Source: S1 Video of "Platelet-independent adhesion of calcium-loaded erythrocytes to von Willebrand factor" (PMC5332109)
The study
The authors perfuse washed human erythrocytes over cultured human endothelial cell monolayers in flow chambers, at a wall shear rate of 100 per s (0.72 dyne/cm2, venular or venous conditions), and test how treating either cell type affects their interaction.

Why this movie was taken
It is part of the basic description of the flow assay, comparing four conditions over human umbilical vein endothelial cells (HUVECs). Icons above each panel give the treatment: red disc, erythrocytes; yellow cell, endothelium. Top left: both control. Top right: control erythrocytes, histamine. Bottom left: ionomycin erythrocytes, control endothelium. Bottom right: ionomycin erythrocytes, histamine. Ionomycin (1 µM, 1 h beforehand) is an ionophore used to load erythrocytes with calcium; histamine (100 µM, in the perfusate) activates the endothelium. Greyscale transmitted-light-type images, 20x objective, no fluorescent marker. Adhesion was recorded for 10 min; no clock is printed and the frame interval is not stated. The scale bar is probably 50 µm, as in the published stills.

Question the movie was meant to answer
Do erythrocytes adhere to the endothelium under flow, and does this differ between the four conditions?

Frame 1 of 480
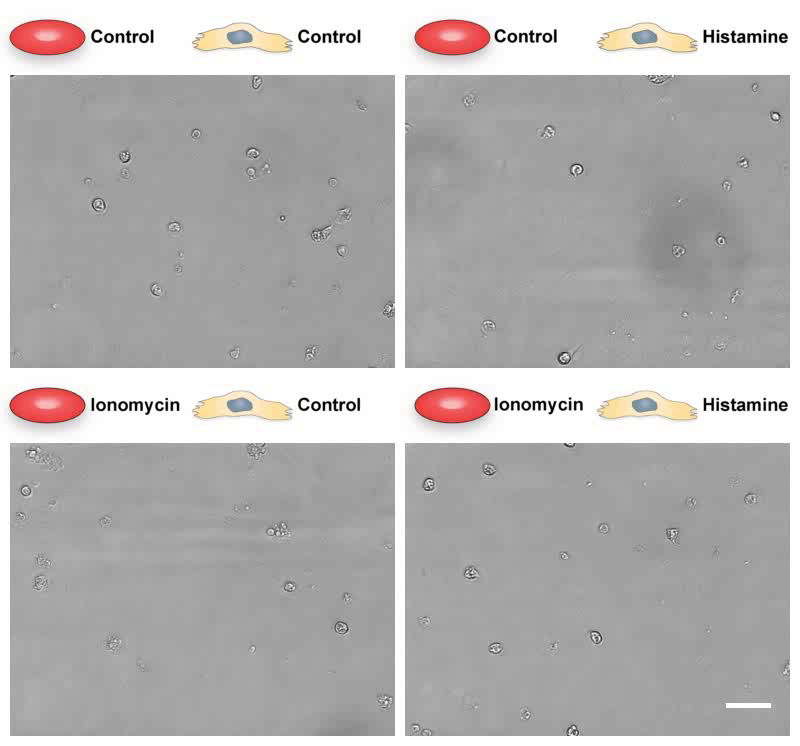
The system is a model venule wall: a HUVEC monolayer with washed human erythrocytes passing over it at low venous shear. Healthy erythrocytes normally slide past resting endothelium, which offers few adhesive ligands, and their flexible, negatively charged surface resists contact.

The experiment perturbs each partner. From other work, calcium loading with ionomycin activates scrambling that exposes phosphatidylserine and opens Gardos channels, so the cells lose potassium and water, shrink and stiffen. Histamine acts through H1 receptors and calcium to release Weibel-Palade bodies, which deliver von Willebrand factor and P-selectin to the endothelial surface. Flow can draw von Willebrand factor into strings. The test is whether either change, or only both together, lets bonds form fast enough to resist drag.

At the start, all four monolayers look similarly sparse. The endothelial cells are so flat that their borders barely show. Scattered rounded or granular bodies lie over them in every condition, controls included. Many look around 10 to 15 µm if the bar is 50 µm, large for erythrocytes, so they are probably rounded or dying endothelial cells and fragments, though some smaller discs could be erythrocytes. One frame cannot separate attached from moving cells, so these bodies set the baseline and do not yet show treatment-dependent adhesion.

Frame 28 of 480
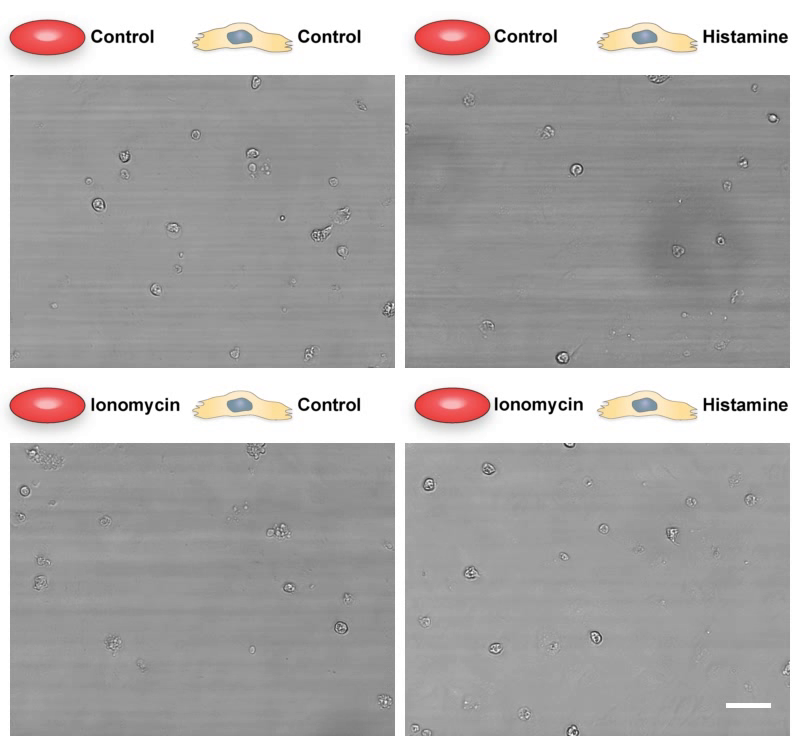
Erythrocytes are now probably reaching the monolayers and passing over them without stopping. Fine streaks along one common axis appear first over the histamine-treated endothelium given control erythrocytes, then in both panels with control endothelium. They are hardly evident in the ionomycin plus histamine panel. Cells carried by the flow would blur this way: at 100 per s, one centred about 3 µm above the wall moves at roughly 300 µm/s, and cells higher up move faster. The staggered onset more likely reflects when the perfusate arrived than a treatment effect.

The rounded and granular bodies hold their places as the streaks begin, and no clear new cell settles among them. Because they precede the visible stream, they are most likely part of the monolayer or its debris, which weakens the earlier suggestion that the smaller discs were erythrocytes. Adhesion is not yet evident in any condition, and the ionomycin plus histamine pair has barely been tested.

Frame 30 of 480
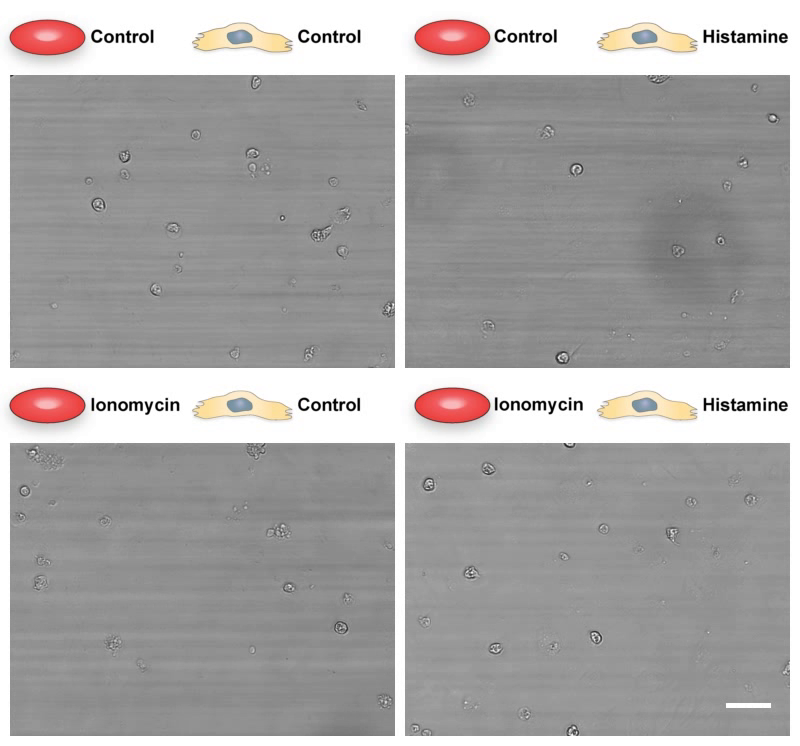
Erythrocytes have now probably reached the fourth monolayer as well. Soft bands along the flow axis, hardly evident before, build over the histamine-treated endothelium given ionomycin erythrocytes, and they also strengthen where ionomycin cells meet control endothelium. All four pairs are therefore probably in contact with flowing cells, although the ionomycin plus histamine pair has had the least exposure.

The bands in both ionomycin panels are broader and more diffuse than the fine streaks over control erythrocytes. One likely reason is that the first cells to arrive travel in the faster midstream, above the focal plane. Near-wall cells, the only ones able to bond, lag behind until slower flow and settling bring them in. A treatment effect on cell shape cannot be read from blur.

No new cell stops on any monolayer, and the pre-existing bodies stay in place, so neither calcium loading nor histamine has yet produced visible capture.

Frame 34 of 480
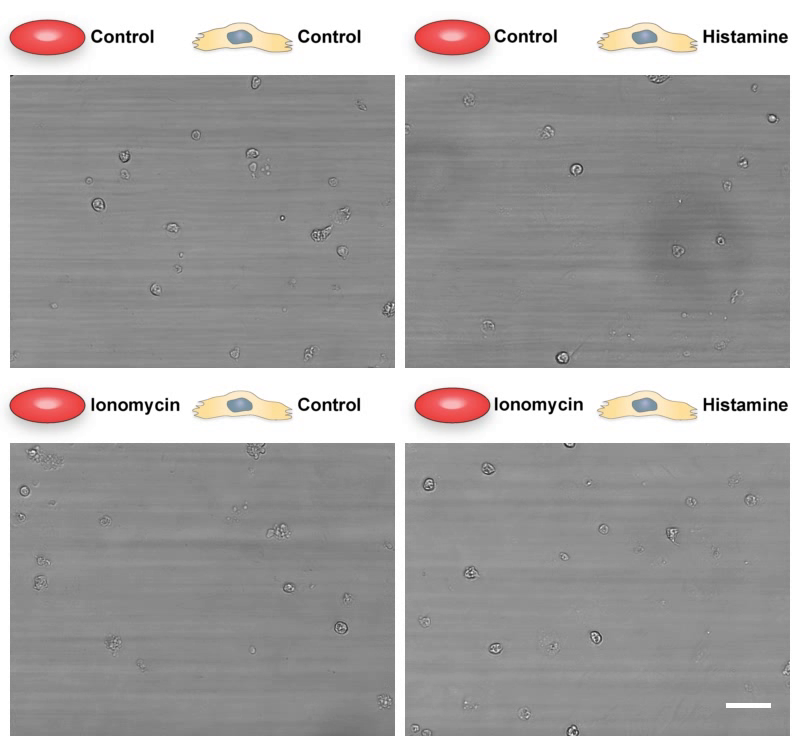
Erythrocytes probably keep streaming over all four monolayers without being caught. The bands along the flow axis rearrange from one frame to the next, as expected for a changing train of moving cells. They also cross unstimulated endothelium, so they should not be taken for von Willebrand factor strings, which would stay anchored and be hard to see without a label.

The bodies already on each monolayer hold their positions and no new cell stays beside them, including where ionomycin erythrocytes meet histamine-treated endothelium. Flow is still blurred into fine streaks over both control-erythrocyte monolayers and broad bands over both ionomycin ones, so near-wall ionomycin cells may still be few. That makes the lack of capture weak evidence so far: bonding needs cells to reach the wall, and histamine, arriving with the perfusate, probably also needs time to drive secretion.

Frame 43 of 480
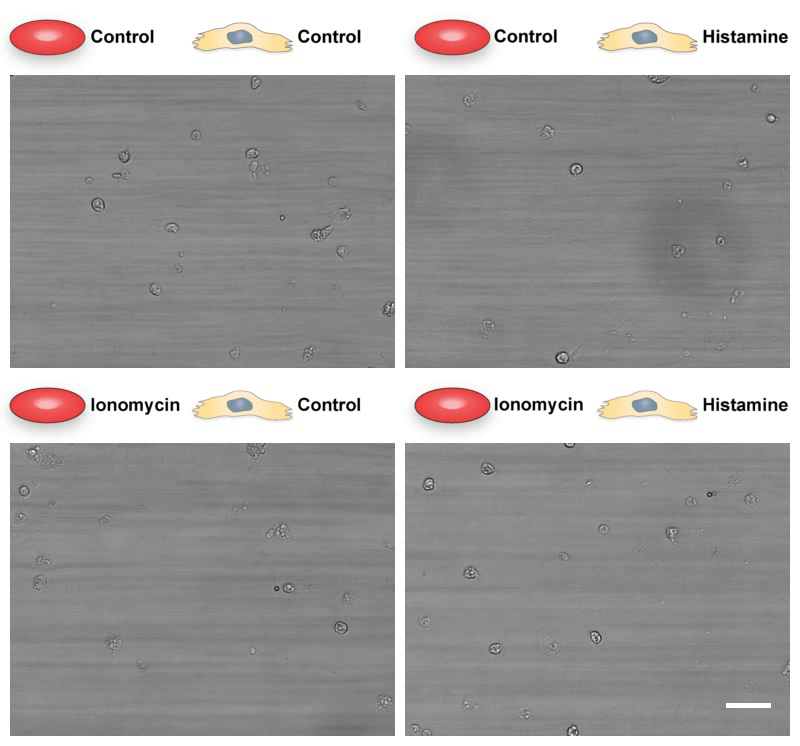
Single erythrocytes have now begun to stop at the wall, in three of the four conditions. Over histamine-treated endothelium, a small ionomycin cell appears on open monolayer, clear of the older bodies, and by this frame it has a paler partner at almost the same spot. Another small, round ionomycin cell sits against a rounded body on control endothelium and holds there over the last frames. Both dark cells are about 6 µm across, as expected if calcium has shrunken and rounded them.

A control erythrocyte is also held beside a body on unstimulated endothelium. It looks edge-on or stretched along the flow, which fits a flexible cell. Contact with a protruding body could snag a cell or slow the local flow, so these two stops need not involve specific adhesion. The pair on open endothelium is better evidence for bonds, perhaps through von Willebrand factor or exposed phosphatidylserine. With one or two cells per panel and so short a hold, no treatment effect can be claimed yet.

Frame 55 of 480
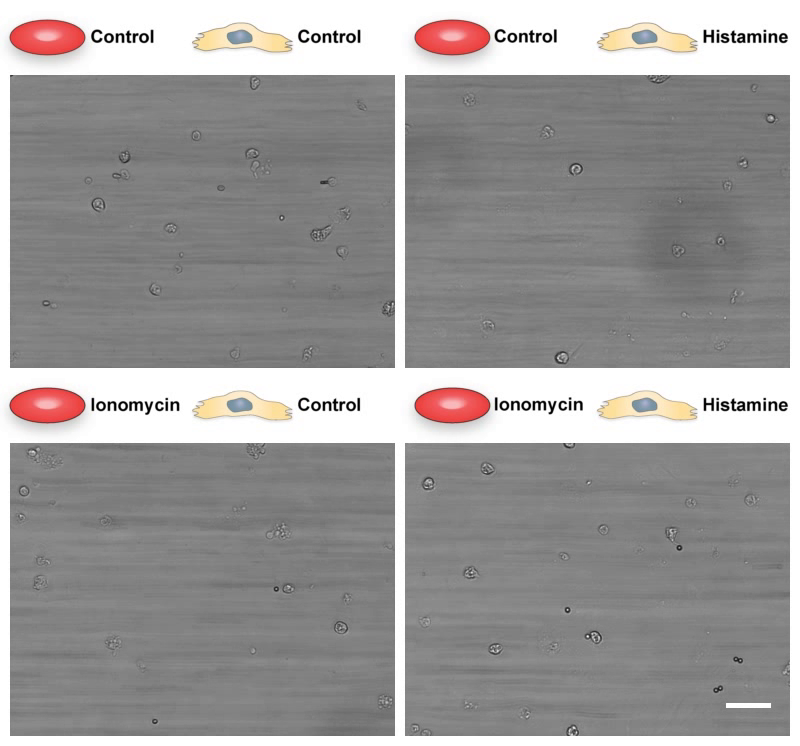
Calcium-loaded erythrocytes are now accumulating fastest on histamine-treated endothelium, but at least some of their attachments are reversible. The earlier pair there holds briefly and then leaves, so those bonds did not persist. About seven other cells stop afterwards: a single cell and two pairs on open monolayer, plus two cells beside older bodies. The pairs may be small aggregates; in other work, calcium-loaded erythrocytes exposing phosphatidylserine can stick to each other. Stopping away from bodies suggests an endothelial ligand, plausibly secreted von Willebrand factor, although nothing here identifies it.

On control endothelium, the first ionomycin cell stays put and one more settles in the open. Control erythrocytes also accumulate on resting endothelium, about four in total, mostly against bodies. Several bind on the same side of their body along the flow axis, as snagging or local sheltering would produce. Control erythrocytes show no lasting capture on histamine-treated cells, so histamine alone looks insufficient so far. These small counts only hint at synergy.

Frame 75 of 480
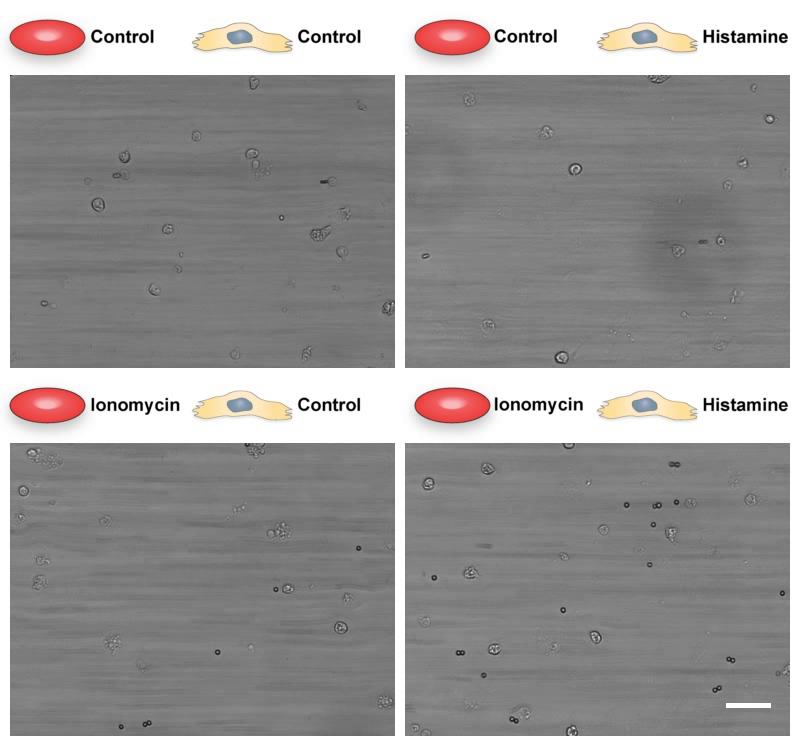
Ionomycin erythrocytes now build up fastest on histamine-treated endothelium, from about seven to roughly twenty, mostly on open monolayer and often in pairs. Capture is outpacing release: both earlier body-side cells leave, and several newer ones hold only briefly. Others creep several micrometres along the flow axis while staying attached, as expected if bonds break and re-form or flexible tethers extend. Von Willebrand factor could act this way, but its involvement remains a guess.

Ionomycin cells also increase on resting endothelium, from two to about six, so calcium loading can permit some capture alone, and histamine probably adds sites.

Control erythrocytes do not accumulate comparably. One leaves open resting endothelium and three remain beside bodies. On histamine-treated cells one now holds downstream of a body and another appears at the end, so the earlier absence of lasting capture there no longer holds. If creep marks flow direction, body-side cells lie downstream, favouring shelter or tethering over upstream snagging.

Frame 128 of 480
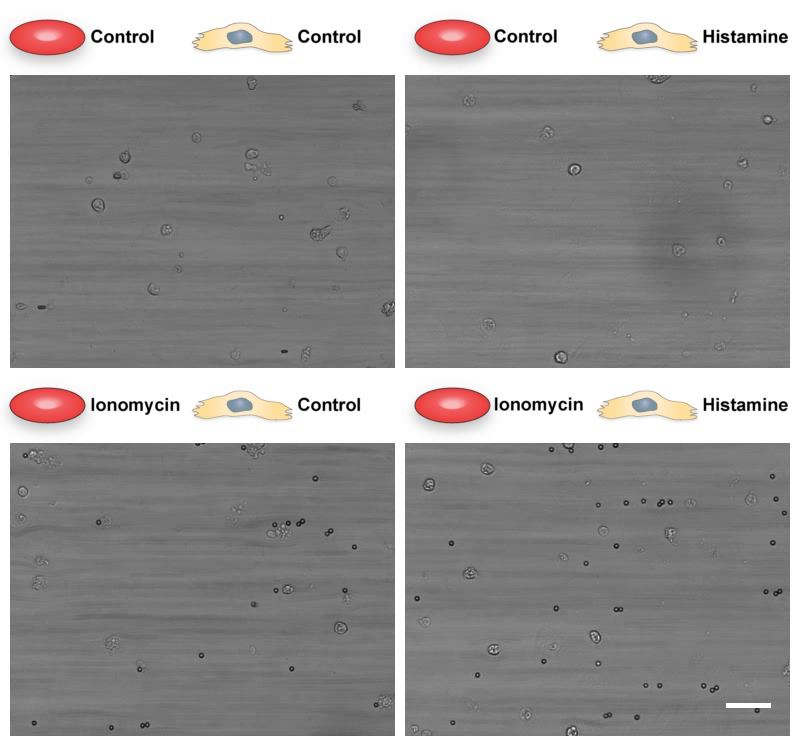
Calcium-loaded erythrocytes are accumulating on both endothelia, and resting cells are keeping pace. On histamine-treated endothelium they rise from about twenty to roughly 37, and on resting endothelium from about six to about 20. The gains are similar, so histamine's early advantage has hardly widened. This weakens the idea of strict synergy: calcium loading supports substantial capture alone, with resting HUVECs supplying some ligand, while histamine probably adds or hastens sites.

Attachment remains dynamic. Several early pairs on histamine-treated cells leave, while others hold or creep, and one ionomycin cell on resting endothelium apparently shifts nearly 20 µm. A row of about six cells persists along the flow axis on histamine-treated endothelium. A von Willebrand factor string could hold them this way, but shelter behind the adjacent body could too.

Control erythrocytes show only a few shifting attachments on resting endothelium. Both seen earlier on histamine-treated cells are gone and none replaces them, so endothelial activation alone does not sustain capture.

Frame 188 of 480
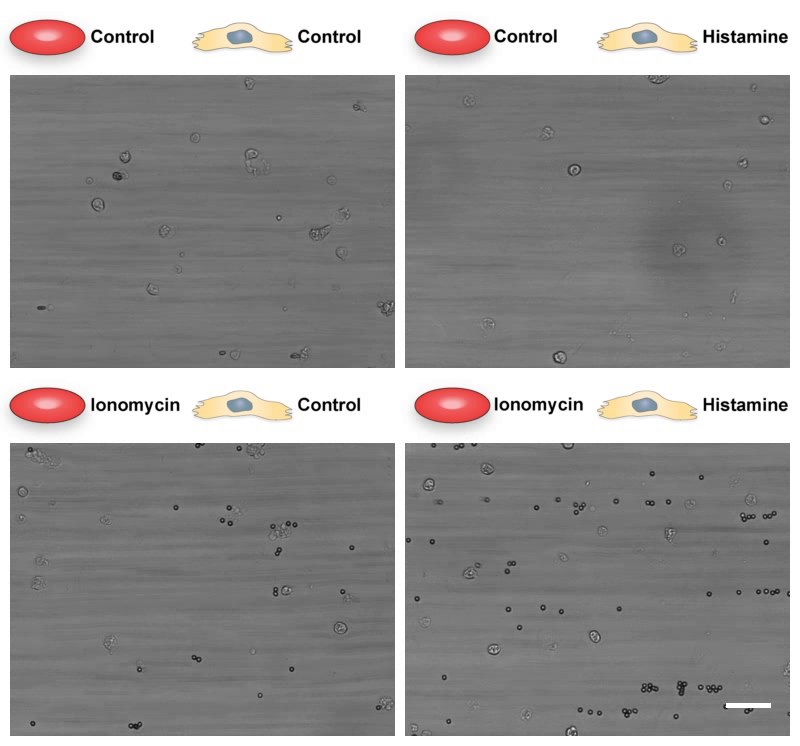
Histamine-treated endothelium is now pulling clearly ahead in holding calcium-loaded erythrocytes. They rise from about 37 to roughly 70, while resting endothelium gains only about six, from about 20 to 26, despite continuing turnover. The earlier reading that histamine's advantage was not widening no longer holds: resting cells may have few lasting sites, whereas activation probably supplies many more.

New arrivals concentrate along flow-aligned tracks. A line of five cells grows into dense clusters, and the older row extends over 200 µm, too far for shelter behind one body. Von Willebrand factor strings would fit, though unlabelled here; phosphatidylserine-exposing cells sticking to one another could thicken the clusters.

Control erythrocytes remain few on resting endothelium and essentially absent on histamine-treated cells. One slides about 70 µm to and past a body, then holds just beyond it, and another holds a body only briefly. This supports the earlier idea that body-side cells are tethered downstream.

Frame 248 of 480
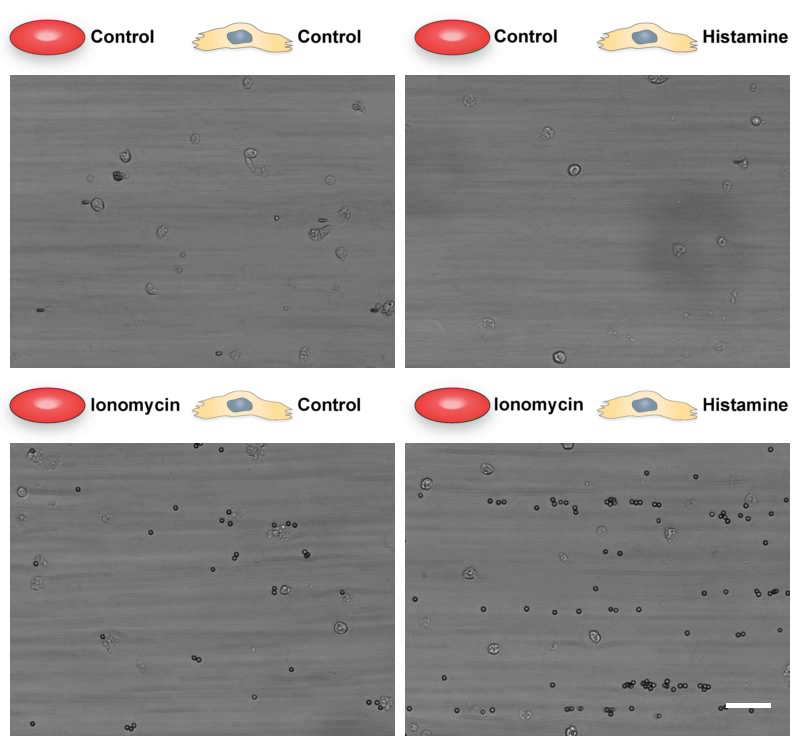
Histamine-activated endothelium keeps widening its lead: ionomycin erythrocytes rise there from about 70 to roughly 90, against about 27 to the low 30s on resting cells. Retention remains partial, as a trio beside a body is lost early while new cells stop elsewhere.

Most gains fall along existing flow-aligned tracks. One row fills in over about 190 µm, another now extends over most of the field, and the dense clusters merge while creeping along the axis. Repeated capture along the same lines supports long, linear adhesive sites, probably von Willebrand factor strings, with cell-to-cell sticking perhaps thickening the clusters.

On resting endothelium, two ionomycin pairs creep nearly 50 µm in the same direction without leaving, so bonds probably re-form as they slip.

Control erythrocytes still turn over: one leaves a body in that creep direction, and newcomers stop mainly on that side of other bodies, supporting downstream tethering or shelter. One also holds beside a body on histamine-treated cells for most of the interval, so capture there is rare, not absent.

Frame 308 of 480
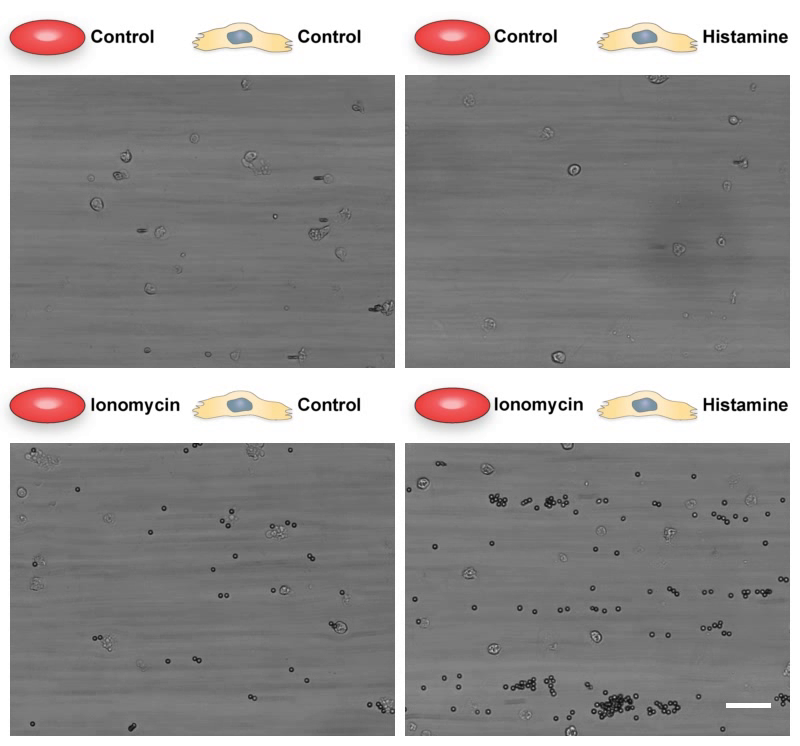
Histamine-treated endothelium now captures ionomycin erythrocytes in bulk as well as singly. They rise from about 90 to roughly 140 or 150, and much of this jump is one dense group of several dozen. The group sweeps in from upstream along the lowest track, already assembled, apparently gathers the few cells in its path, and slips about 100 µm in jerks over roughly ten frames before holding. Its cells therefore did not bind here one by one, and counts now overstate independent captures. It was probably an aggregate stuck together through phosphatidylserine, or a string of cells that broke loose upstream.

Other clusters also slip and then hold. One slides about 130 µm downstream and stops, and another shifts about 60 µm early before arresting, while many single cells along the tracks move only slightly. Clusters carry more drag, so bonds may fail together and re-form farther along, or von Willebrand factor strings, if present, may stretch or partly detach.

Ionomycin cells on resting endothelium rise from the low 30s to about 40. Control erythrocytes still turn over, mostly downstream of bodies. One holds on open histamine-treated monolayer before leaving, so histamine alone permits only sparse, sometimes transient capture.

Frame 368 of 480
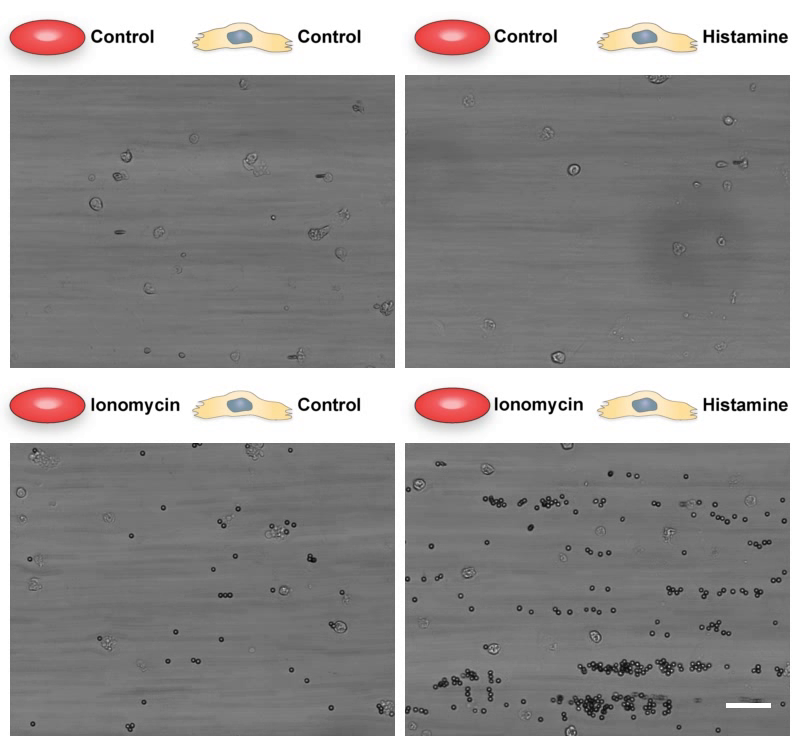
Histamine-activated endothelium takes up a second bulk load of ionomycin erythrocytes, raising the total from about 140–150 to roughly 240. A band of several dozen cells, about 150 µm long, streaks in from upstream along a line that was nearly empty, brakes within a frame or two, slides about 30 µm more and then holds, creeping only slightly. It arrives already assembled, so it was released upstream and re-caught, as a phosphatidylserine-linked aggregate, as cells on a detached von Willebrand factor strand, or both; no label separates these.

Held clusters yield to drag without letting go. One slides and spreads 70–80 µm downstream, while the earlier dense group lengthens along the flow. Moving streaks along that group's track suggest still more cells arriving or leaving. Single cells on other tracks mostly stay put, so attachment there resists this shear.

On resting endothelium, ionomycin cells turn over with little net gain. One control erythrocyte apparently creeps about 25 µm clear of its body, still attached, which favours adhesion over simple shelter. On histamine-treated cells, two pale bodies, possibly erythrocytes, now lie downstream of older bodies; capture there stays sparse.

